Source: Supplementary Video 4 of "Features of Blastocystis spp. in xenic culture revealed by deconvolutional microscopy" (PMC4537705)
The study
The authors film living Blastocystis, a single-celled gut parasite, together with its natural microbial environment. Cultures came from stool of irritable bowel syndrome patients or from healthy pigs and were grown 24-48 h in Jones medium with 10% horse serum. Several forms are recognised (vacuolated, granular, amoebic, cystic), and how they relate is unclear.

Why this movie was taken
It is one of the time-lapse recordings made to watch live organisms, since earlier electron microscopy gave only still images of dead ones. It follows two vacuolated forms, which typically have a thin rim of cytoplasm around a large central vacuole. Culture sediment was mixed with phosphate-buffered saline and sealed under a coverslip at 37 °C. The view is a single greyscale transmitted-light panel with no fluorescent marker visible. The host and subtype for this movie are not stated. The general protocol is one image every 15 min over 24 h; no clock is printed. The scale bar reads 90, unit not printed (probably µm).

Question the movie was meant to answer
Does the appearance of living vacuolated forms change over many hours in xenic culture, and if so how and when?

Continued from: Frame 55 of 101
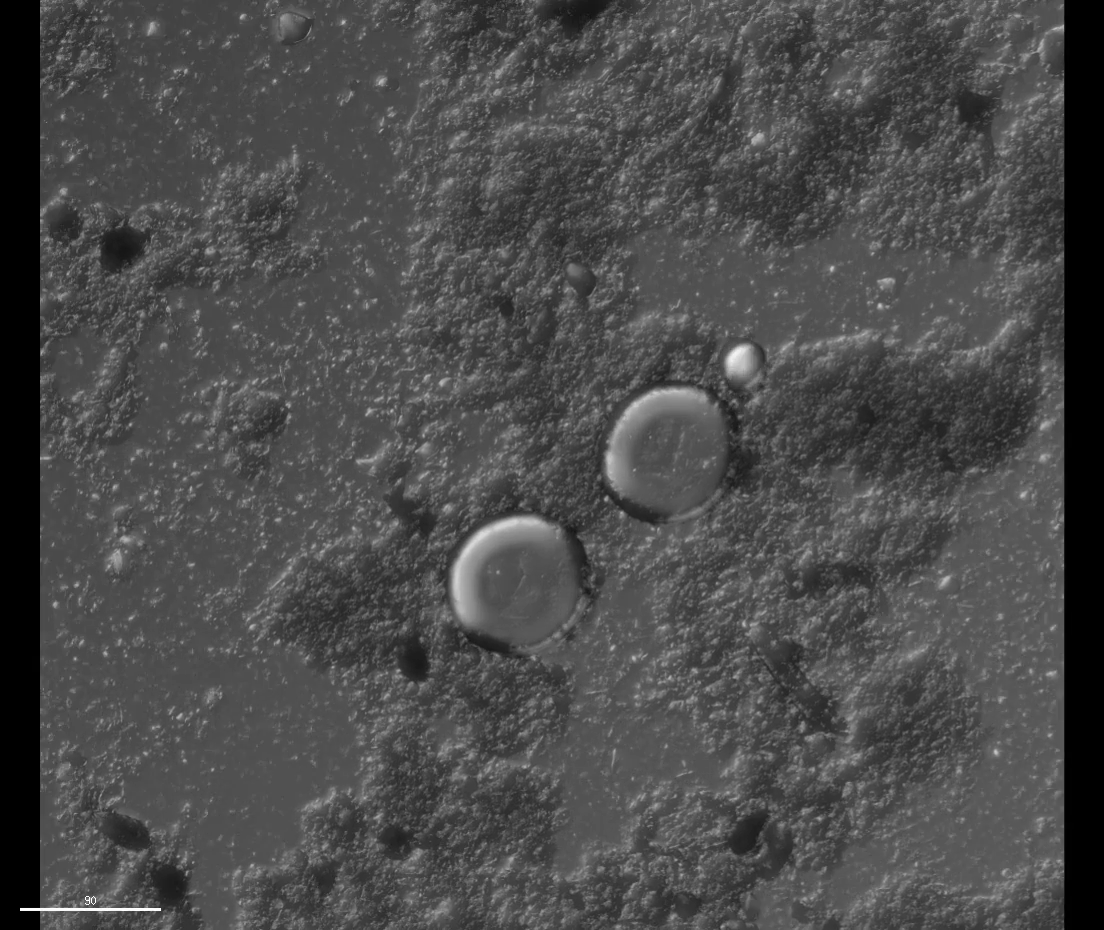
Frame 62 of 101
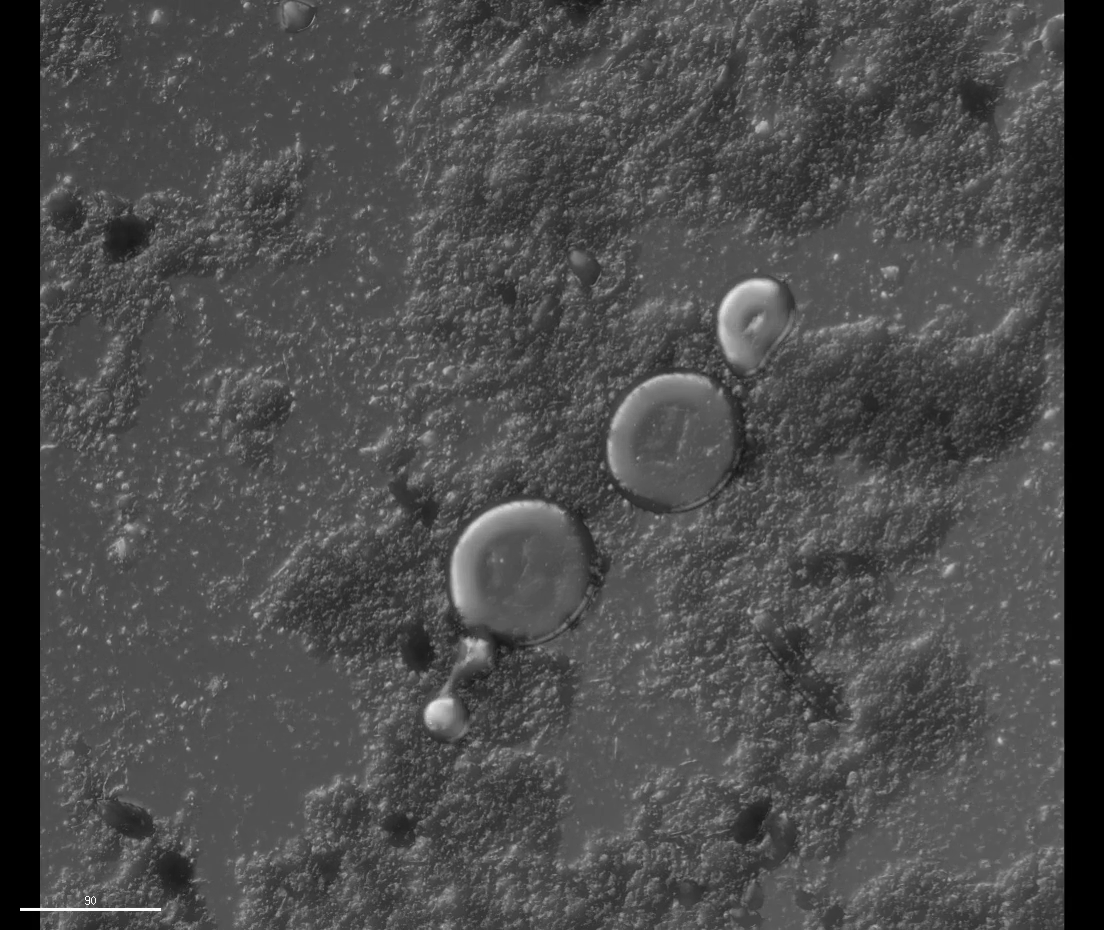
The lower cell now appears to extrude material through one small site on its rim, probably as internal pressure pushes contents past a weakened cortex or surface coat. Its border is unbroken for most of this interval, roughly 1¾ h if the 15-min spacing holds. A knobby protrusion then emerges, and by the next frame it is a thin stalk ending in a refractile bulb, which goes on swelling. Blebbing or leakage fits this abrupt, localised onset better than binary fission, since the cell shows no furrow; budding remains possible.

The body beside the upper cell also enlarges, becoming pear-shaped, tapering toward that cell and gaining a central ring-like feature. This makes a gas bubble less likely; a swelling extrusion fits better. Small beads come to lie in the gap, but I see no continuous neck.

Neither large cell shrinks; the lower widens by about 6% and the upper by about 3%. Their edge relief nevertheless weakens, by about a sixth in the upper cell over the interval and by about an eighth in the lower one from the moment its protrusion emerges, when its widening also slows. The bacterial mats show no such loss of contrast. The cells are probably losing contents that their outlines alone do not reveal.

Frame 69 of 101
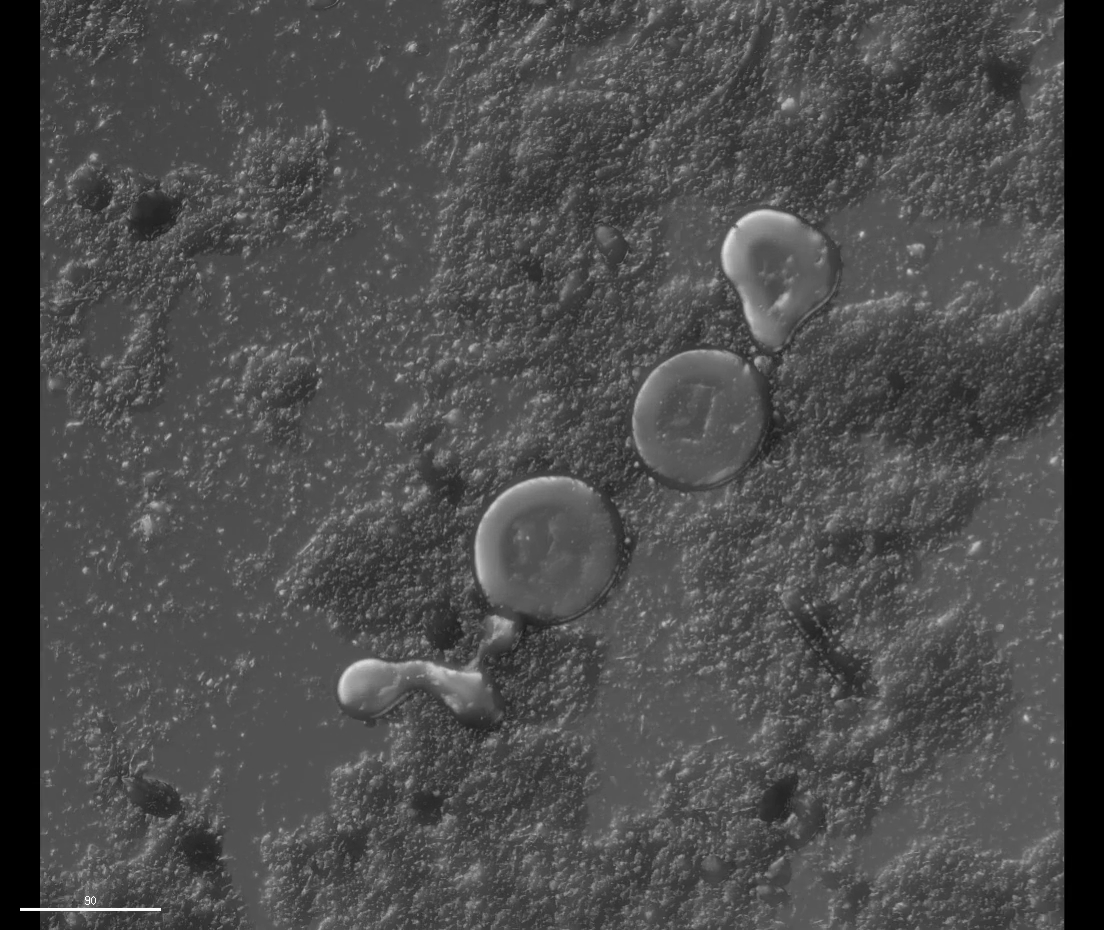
The lower cell's extrusion grows from a bulb into a long, lobed arm, probably as pressurised contents keep flowing through the same narrow outlet. Over about 1¾ h, if the 15-min interval holds, the bulb first broadens, then sends a blunt lobe sideways into open fluid, advancing fastest mid-interval and slowing later. The stalk stays narrow, and material beyond it stays cohesive, so a membrane or viscous surface probably encloses it. Passive outflow past the mat would take this path, though a pseudopod-like extension cannot be excluded; I see no retraction.

The body beside the upper cell swells steadily toward that cell's size and stays tapered toward it. Beads persist in the gap, so extrusion through a hidden neck remains plausible but unproven.

Both large cells widen by only 2-3%, but the edge relief of each weakens by a further quarter or more, and the central marks sharpen in the upper one. Thinning as contents leave fits this better than flattening alone, which should widen the cells as it lowers them. Relief depends on thickness and refractive index together, so dilution of the contents could also add to it.

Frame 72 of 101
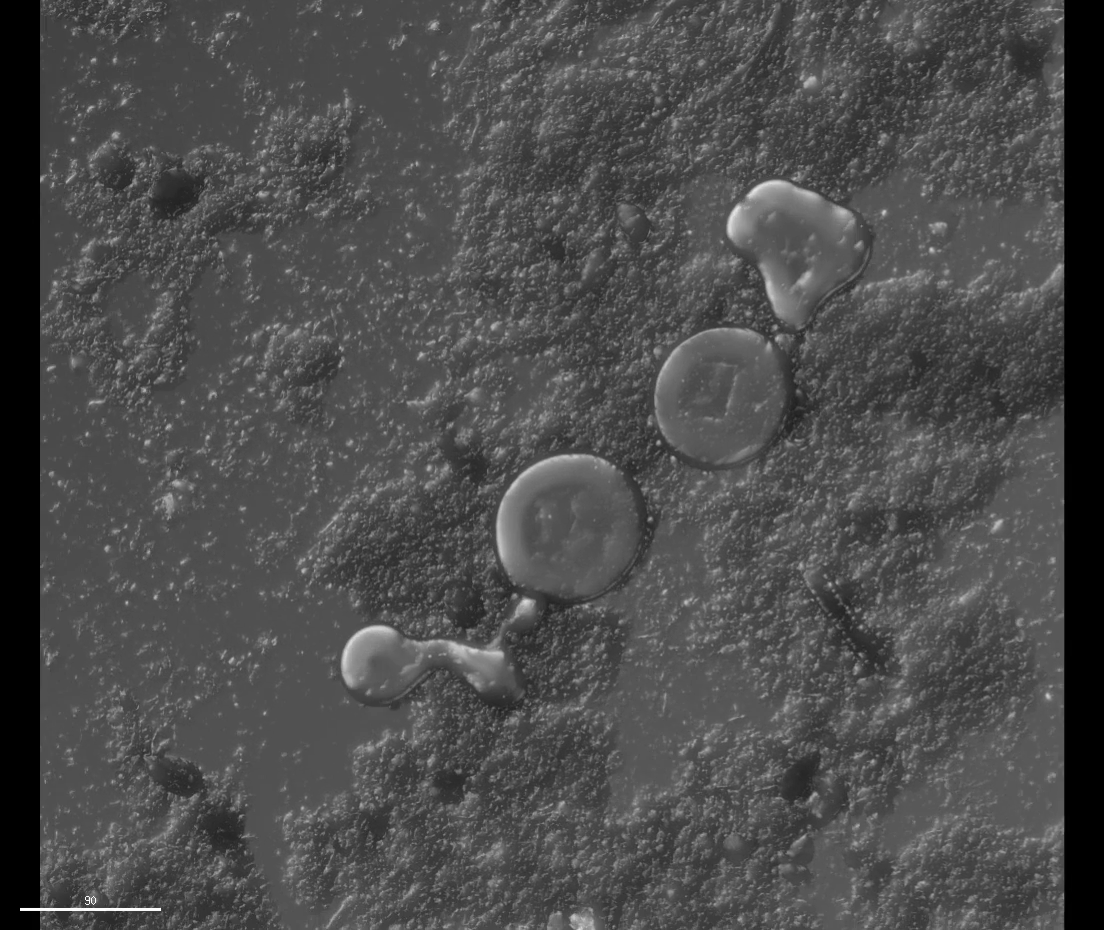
The lower cell's extruded material is collecting in the far end of the arm, over about 45 min if the 15-min interval holds. The terminal bulb grows steadily, rounding to roughly a third wider, while the waist behind it thins and the segment next to the cell narrows. The bend stays fixed against the mat. A cohesive fluid inside a tense surface would behave this way, with narrow parts draining into the widest one. The bulb's growth therefore needs only part of its supply from the cell, and the narrowing may mean outflow is slowing.

The body beside the upper cell broadens away from that cell, changing most mid-interval from pear-shaped to two blunt lobes, with its tapered end still at the beaded gap. This soft, uneven spreading further weakens the gas-bubble idea and fits inflow through a hidden neck; amoeboid extension remains possible.

Neither large cell shrinks in outline. The upper cell's angular central marks sharpen slightly, consistent with its surface sagging as contents leave, though thickness is not measured here.

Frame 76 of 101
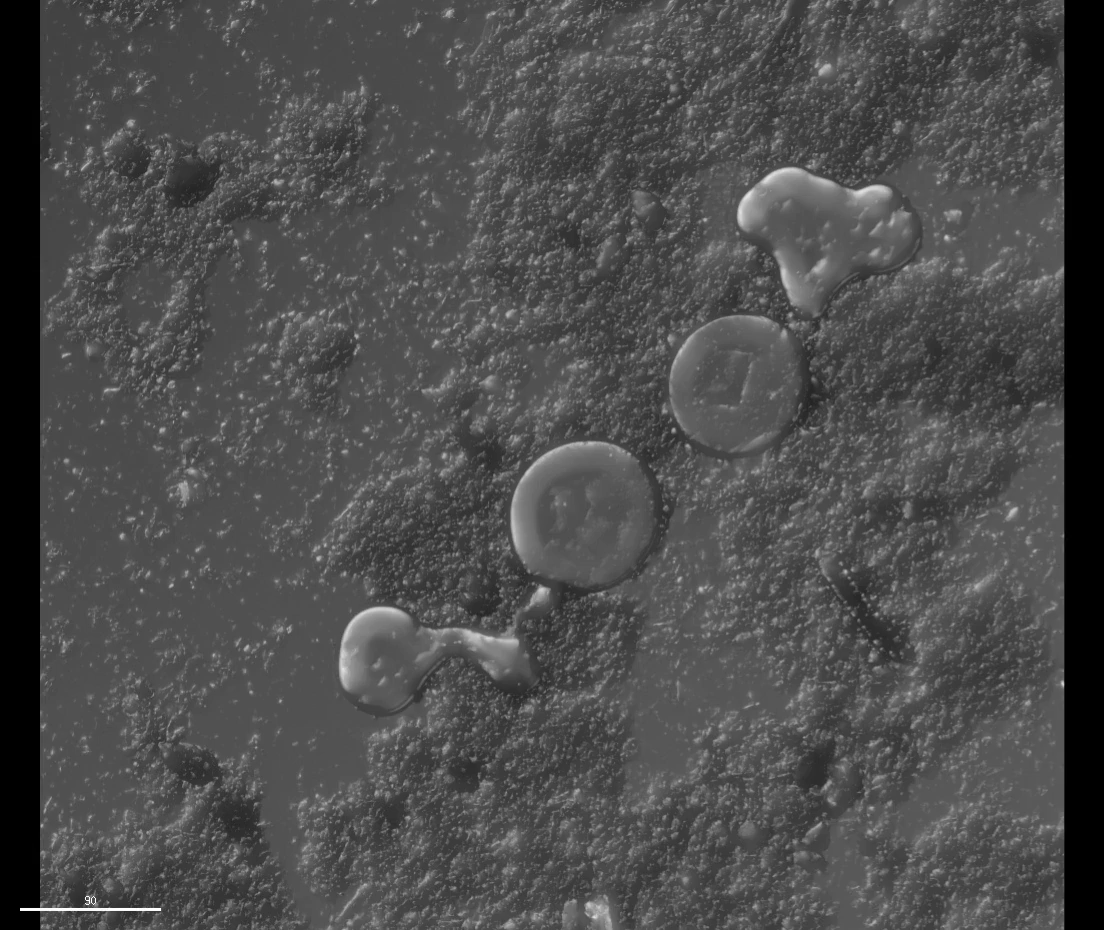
The body beside the upper cell now spreads mainly in one direction, probably because its soft contents are moving where the bacterial mat resists least. Over about an hour, if the 15-min interval holds, its side lobe pushes steadily into the clearing, widening the body by about a quarter, with a shallow notch between the two lobes. Its tapered end stays at the beaded gap. Small refractile spots or pits also become more numerous inside the new lobe, so the material is not uniform; they could be granules, vesicles or surface dimples. Inflow through a hidden neck still fits, but directed lobe growth keeps amoeboid extension possible.

The lower extrusion's end bulb lengthens across the arm's axis and is no longer round, while the waist hardly thins. Draining of the arm, which I proposed earlier, therefore explains less of this growth; continued supply from the cell or water uptake is more likely.

Both parent cells keep nearly the same diameters and central markings, but their edge relief falls by about another seventh, consistent with contents still leaving while the outline stays fixed.

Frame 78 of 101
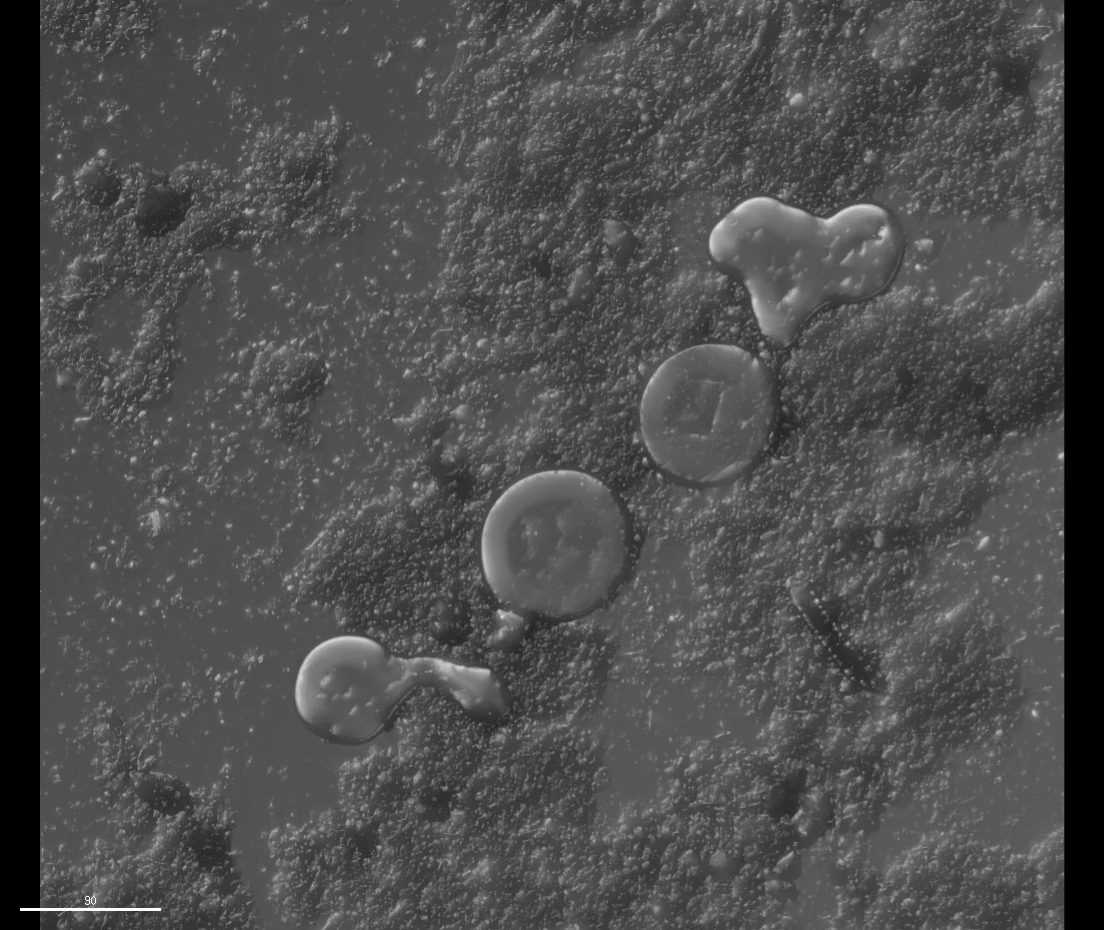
The lower cell's extrusion appears to have broken from its source: the narrow link between arm and rim parts within the first frame, about 15 min if the interval holds. A short, irregular stub stays at the cell's rim, and the arm now ends freely on the mat. A thinning neck probably pinched off under surface tension or drift, though an unresolved strand could remain. No spill is visible, so the exposed ends have probably resealed, or the material is cohesive without a membrane.

The detached bulb still widens outward and becomes rounder, so my preference for continued supply from the cell no longer suits this growth. Redistribution within the arm, water uptake or flattening would suffice.

The upper body's side lobe also extends and rounds while its notch deepens and its tapered end stays put. Its growth therefore does not prove a hidden neck either. Both parent cells keep their outlines and central markings, with no sign of collapse after the break.

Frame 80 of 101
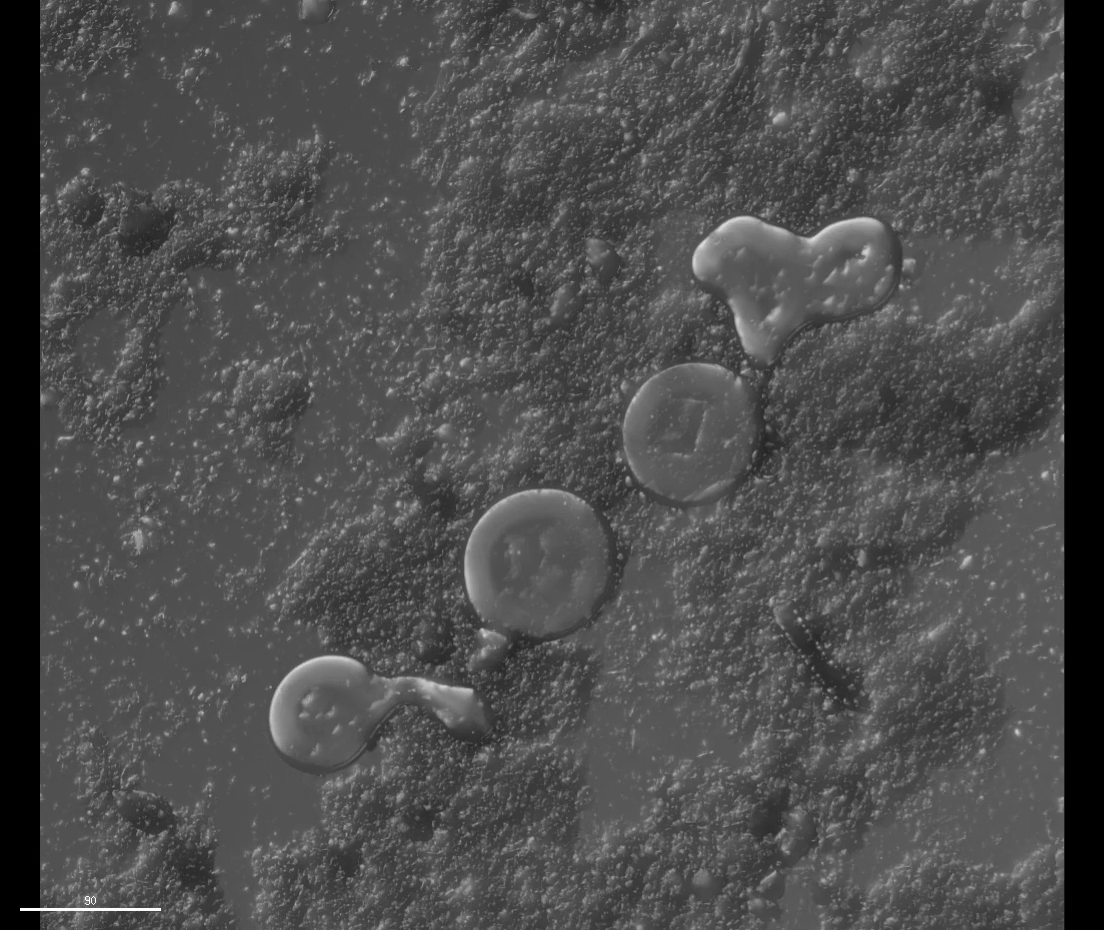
The detached extrusion keeps spreading without a visible supply from the lower Blastocystis, which supports redistribution or water uptake rather than continued outflow. Over about 30 min, if the 15-min interval holds, its bulb widens by nearly a tenth, advancing into open fluid while the waist and free end stay fixed against the mat. The arm segment looks slightly slimmer, so some material may be draining into the bulb. The gap to the rim stub remains open, and the stub neither regrows nor leaks visibly, consistent with a sealed or plugged outlet.

The body beside the upper cell extends its side lobe in the same direction again, while its opposite lobe and tapered end stay in place. An irregular pit in the growing lobe becomes more distinct, probably a surface dimple or vacuole, as the soft material spreads or thins. Amoeboid movement remains possible, but no trailing edge retracts.

Both parent cells keep their diameters and central markings, showing no collapse or renewed swelling.

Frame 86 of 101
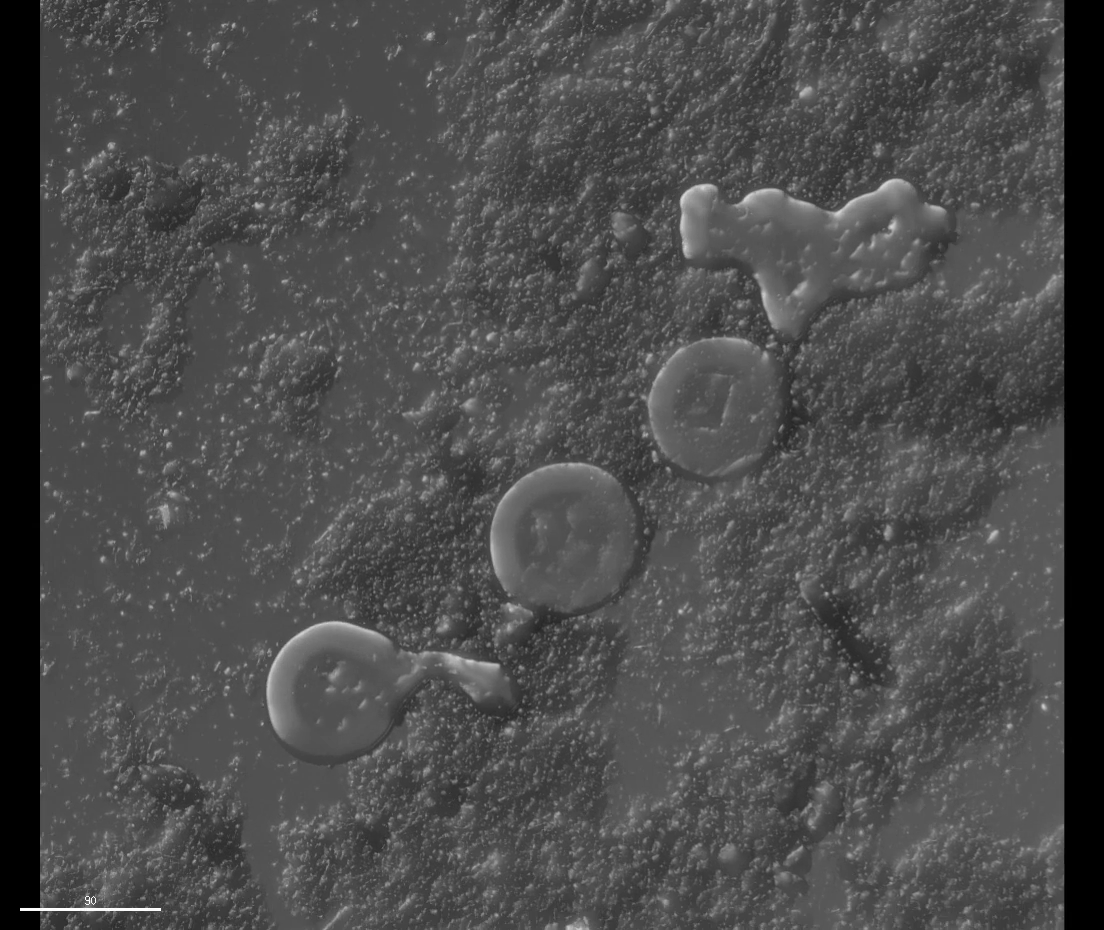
The body beside the upper *Blastocystis* now pushes out at several sites, so its spread is no longer mainly one-directional, as I described earlier. Over about 1½ h, if the 15-min interval holds, the lobe that had stayed put bulges mid-interval into a rounded knob, which then broadens crosswise into a blunt hammerhead, probably where the bacterial mat resists it. Smaller knobs sprout from the opposite lobe. Surface tension alone would round the body, so local yielding of a skin-like boundary or uneven mat resistance is probably shaping it. Amoeboid protrusion remains possible, but nothing clearly retracts and the tapered end stays beside the cell.

The detached bulb from the lower cell steadily widens by about a fifth, while its arm hardly thins and the rim stub stays separate. Draining of the arm therefore explains little of this growth; water uptake or flattening fits better.

Both parent cells keep their diameters and central markings, apparently uncoupled from this spreading.

